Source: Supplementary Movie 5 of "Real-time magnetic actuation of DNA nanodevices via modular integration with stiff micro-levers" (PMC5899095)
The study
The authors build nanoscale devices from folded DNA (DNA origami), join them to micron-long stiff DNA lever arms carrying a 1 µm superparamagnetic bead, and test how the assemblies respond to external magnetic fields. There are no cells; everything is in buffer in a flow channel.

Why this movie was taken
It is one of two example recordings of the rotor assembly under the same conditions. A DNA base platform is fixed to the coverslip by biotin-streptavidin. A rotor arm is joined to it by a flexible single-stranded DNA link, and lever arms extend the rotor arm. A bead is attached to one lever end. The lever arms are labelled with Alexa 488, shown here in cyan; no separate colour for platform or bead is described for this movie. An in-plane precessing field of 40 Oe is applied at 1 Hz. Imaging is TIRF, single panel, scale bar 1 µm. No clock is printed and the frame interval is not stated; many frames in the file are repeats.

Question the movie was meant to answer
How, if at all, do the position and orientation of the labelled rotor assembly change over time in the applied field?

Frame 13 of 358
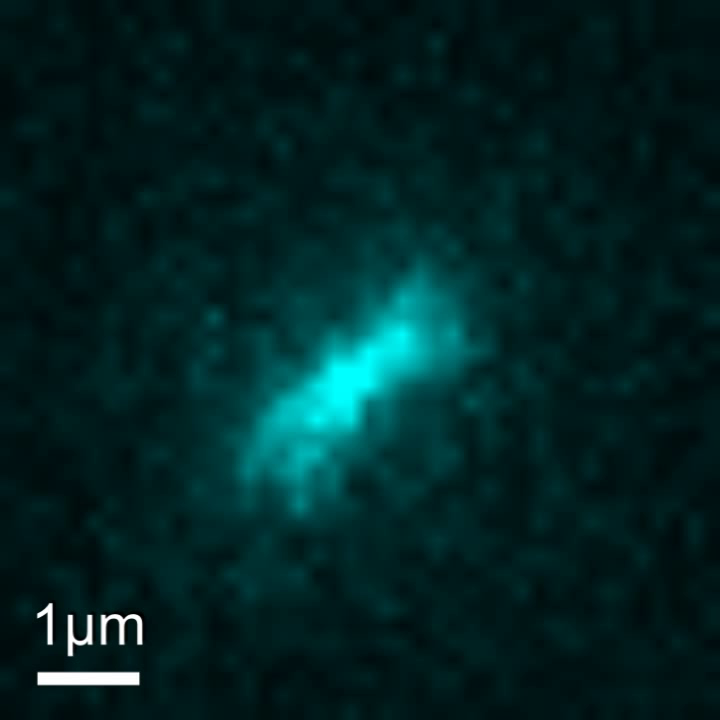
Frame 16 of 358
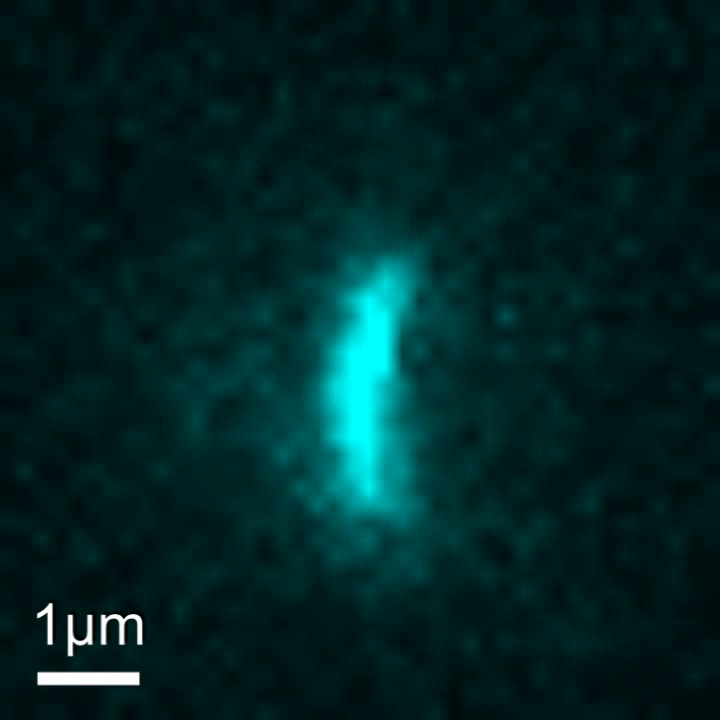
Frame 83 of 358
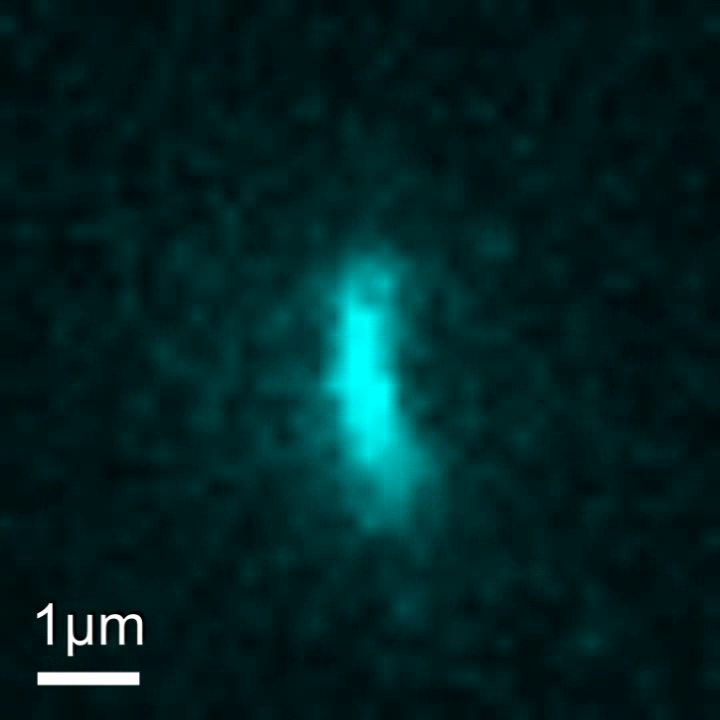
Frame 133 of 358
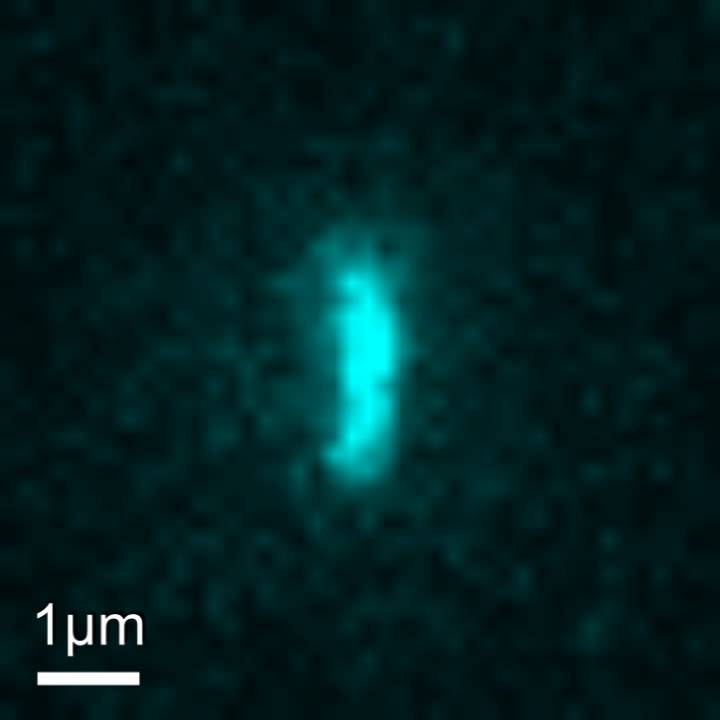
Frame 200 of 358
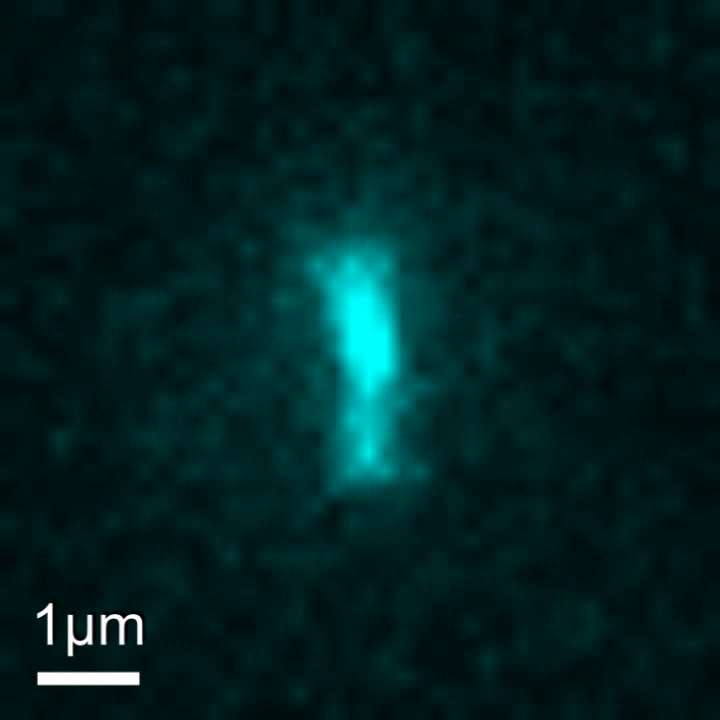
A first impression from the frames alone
The longer arm brightens and extends as the rotor lags, then dims and shortens as it catches up. Seen: near frames 90-112 the longer arm appears longest (about 2.2 µm) and unusually bright (frames 92, 102, 112) while steps fall to 19-31°. By frame 123 the arm is short and dim, and the steps are mostly 42-45°. Established: TIRF signal falls steeply with height, and drag rises near a wall. Bleaching cannot brighten an arm. Inference: the arm, probably with its bead, tilted toward the glass, slowed through wall drag or brief contact, then lifted. Drive on this rotor would then depend on a slow out-of-plane motion that a planar angle trace misses. Tilt could also distort the measured angle, and a smaller lag around frames 230-250 does not show the same clear lengthening.

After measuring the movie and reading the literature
Magnet-driven DNA rotor arm brightens as it slows
In one strong episode in one movie, the long arm of a magnet-driven DNA rotor grew brighter and longer, as if tipped toward the glass, while rotation slowed, then dimmed and shortened as it caught up; none of nine slow spells in a matching movie showed this, so tilt as the cause of slowing is unproven.

The limit comes first: this is one strong episode in one rotor. In the matching 1 Hz rotor (Movie 6), 0 of 9 slow spells show raised total light and light and step are uncorrelated (rho -0.02). Height, bead and field phase were not recorded, so the cause cannot be tested here.

The assembly is a stiff labelled rod pivoting on a DNA platform, with a bead on one end. I collapsed repeated frames to 107 exposures and measured each arm from a fitted pivot.

What is seen is solid. At frames 93-110 the longer arm is about 48% brighter than before and reaches 2.18 rather than 1.63 µm, while steps fall from 38° to 27°. At frames 117-133 it is dim, short and fast at 42°. Total light rises about 25%, which bleaching or reduced blur does not explain. The short arm does not brighten and the background barely changes, arguing against focus or lamp changes.

Tilt is the best inference. In evanescent light an arm nearer the glass is brighter and visible for longer; the reaches of the two arms are anticorrelated. A faint glow at 3.7-3.9 µm appears only at frames 97-110 and turns with the arm. It may be labelled material on the bead dipping into view, or temporary cargo; free levers exist in the preparation. The paper measures several degrees of out-of-plane motion for levers in static fields.

That tilt slowed the rotor is a weaker inference. Brightening begins at frames 87-90, just before slowing. All 3 of the clearest slow spells have a bright arm, but two last a single exposure, and with a looser threshold only 3 of 5 do. Of 4 fast spells one is clearly dim and one is bright. The rotor was also about 29° ahead before it slowed, and speed had nearly recovered at peak brightness. A bead re-orienting on its attachment could move height and phase together. 'Lag' means relative to mean rotation. Movie 2 leans the same way but is confounded by blur.

The authors already suggest surface interaction for poor tracking above 1 Hz, and a later nanorotor paper explains lag by drag and surface interaction. What is left as new is one unreported 1 Hz episode linking apparent arm height and phase. Two-depth TIRF or bead-height tracking with a field clock, over many rotors, would decide it.

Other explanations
1. Common cause, about 35%: the bead rolls or re-orients on its attachment, or its moment tips, changing arm height and arm-field angle together. For: lead before lag, full recovery, dissociation of brightness and speed at frames 106 and 283. Against: no direct evidence; bead not visible.
2. Added cargo, about 15%: a second bead or labelled lever couples briefly, adding drag and pulling the arm down. For: co-rotating glow only at frames 97-110; free micro-levers exist in the preparation (Supplementary Fig. 11). Against: no approach or departure seen; a permanent attachment on the bead would also appear only on dipping. Border glows in Movie 6 stay at 41-50° whatever the arm angle.
3. Chance coincidence of independent tilt and speed fluctuation, about 10%: one strong event in this movie, none in Movie 6.
4. Focus, lamp, display scaling or frame timing, under 5%: would alter both arms or background; a dropped exposure gives larger steps.
5. Motion blur, under 5% for the event: total signal rises about 25%. It may explain band correlations in Movie 2.
6. In-plane bending: short arm deviates up to 12° against a mean of 5.9°; it may distort angle slightly but cannot brighten the arm or give 60°.
7. Pivot slide along the arm: long arm gains about 0.5 µm, short loses under 0.1 µm.

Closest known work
PMC5899095 (opened): same rotor; already proposes surface interaction for poor tracking above 1 Hz and measures out-of-plane motion of levers in static fields. Left as new: one 1 Hz rotor episode in which apparent arm height and phase change together.
PMC13579214, Magnetic DNA Origami Nanorotors (opened, passages), nearest independent paper: TIRF of DNA rotors in rotating fields; lag and slips explained by magnetic torque against drag plus rotor-surface interaction. Different: nanocubes on a 415 nm bundle; no brightness or height link in the passages read.
PMC4753417 (opened, passages): magnetic microparticle at the synchronous/asynchronous transition, held 20 µm from the wall, so no wall effect.
PMC4285862, TIRF guide (search abstract only): depth-dependent brightness.

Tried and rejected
Bleaching, background change, repeated frames and motion blur as causes of the brightening. An independently passing particle as the glow: it turns with the arm. A general brightness-speed rule: 0 of 9 slow spells in Movie 6, and mixed counts at the looser threshold in Movie 5. Whole-movie correlations in Movies 2 and 6: confounded by speed changes, arm-sign swaps and blur; rerun by segment. First script failed for memory.

